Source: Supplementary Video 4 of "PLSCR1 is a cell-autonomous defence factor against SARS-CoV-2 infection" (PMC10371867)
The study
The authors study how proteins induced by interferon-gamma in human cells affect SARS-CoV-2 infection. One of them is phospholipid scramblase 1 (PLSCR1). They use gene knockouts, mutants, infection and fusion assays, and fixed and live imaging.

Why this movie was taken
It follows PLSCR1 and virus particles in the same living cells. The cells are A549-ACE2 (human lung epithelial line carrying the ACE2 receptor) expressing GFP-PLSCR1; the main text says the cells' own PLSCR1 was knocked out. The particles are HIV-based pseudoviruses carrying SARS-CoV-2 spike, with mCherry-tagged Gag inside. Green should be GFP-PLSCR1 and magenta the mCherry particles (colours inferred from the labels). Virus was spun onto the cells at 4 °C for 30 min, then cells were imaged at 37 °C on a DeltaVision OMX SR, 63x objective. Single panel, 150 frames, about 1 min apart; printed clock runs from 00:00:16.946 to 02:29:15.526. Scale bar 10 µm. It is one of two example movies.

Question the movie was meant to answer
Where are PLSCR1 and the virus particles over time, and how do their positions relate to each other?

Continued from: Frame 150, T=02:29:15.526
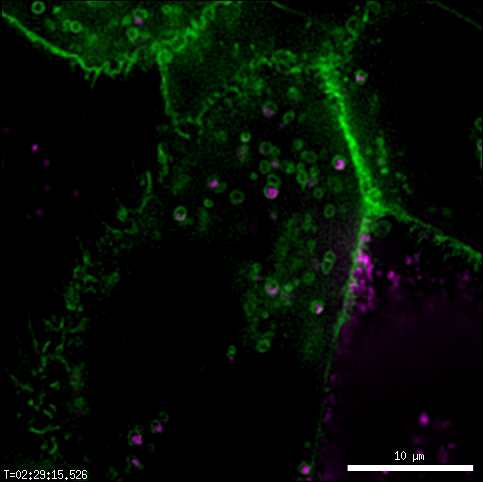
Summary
PLSCR1 lies in the plasma membrane and in the limiting membrane of many vesicles, so it occupies both places where spike could fuse. After the cold spin, virus at 0 min sits mostly along borders and protrusions. By 7–16 min some mCherry lies inside PLSCR1 vesicles, while virus also persists at the surface, so uptake is uneven. From about 30 min, PLSCR1-rimmed vesicles carry virus through the cytoplasm. They cluster, scatter and move along borders, probably by motor-driven transport; one travels about 5 µm up the right border between 65 and 71 min. Some associations last: two compartments by the right border are followed from 44 to 52 min, and one in the upper cytoplasm from 112 to 131 min and probably to 149 min. Signals that faded and returned there, rim and virus together, favour focal movement over core release. At 149 min several compartments still hold mCherry, though most PLSCR1 vesicles look empty. From about 115 min, virus also accumulates strongly at the border between the central cell and its low-GFP right-hand neighbour. Meanwhile folds, ribbons and tethers of PLSCR1-rich membrane repeatedly form and disappear at cell contacts, probably through actin remodelling.

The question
The movie answers the question partly. PLSCR1 stays on the surface and vesicles throughout, with or without virus, whereas virus shifts into PLSCR1-rimmed compartments. In and around the central cell, about 17% of distinct mCherry spots lie inside a PLSCR1 ring in the first 15 min, about half at 30–60 min and about 73% in the last 15 min, against about 5% expected by chance. Virus often looks displaced to one side of its ring, but the displacement is a constant channel offset of about 0.3 µm; allowing for it, most ring-associated virus is central, as expected for particles in the lumen. PLSCR1 is therefore positioned where entering virus could fuse. This fits other work in which PLSCR1 limits spike-driven entry mainly by the endosomal route (PMC11486371). Colocalisation is incomplete, because only about 13–26% of PLSCR1 rings hold visible virus and rimless particles persist, especially in low-GFP neighbours. One plane per minute cannot track every vesicle or fully exclude overlap in depth. Nothing shows whether PLSCR1 is recruited by virus, whether cores are released, or whether fusion is blocked.

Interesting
Some compartments keep bright mCherry to 149 min. They could hold unfused particles or only residual protein, since mCherry stays fluorescent in lysosomes (PMC3931630). I am confident of the retention, but not of its cause. Rab5, Rab7 and LAMP1 markers, with a core-release assay with and without PLSCR1, would separate these.

At the low-GFP right-hand neighbour's border with the central cell, bright mCherry expands about threefold between 115 and 125 min and stays to 149 min, and PLSCR1-rich protrusions of the central cell partly overlap it. It could be bound virus gathered on membrane folds, virus-laden membrane entering the plane, or particles inside the neighbour. I am confident of the increase in this plane, less so of its cause. Z-stacks and antibody labelling of surface spike on unpermeabilised cells would tell, compared across many cells with different GFP levels and with actin flow blocked.

The central cell's left border turns from a smooth line at 74 min into short PLSCR1-rich strands at 149 min. This could be actin-driven remodelling, or the plane now cutting surface folds. I am sure of the change, less so of its cause. Z-stacks with an actin reporter, with and without virus, would test it.

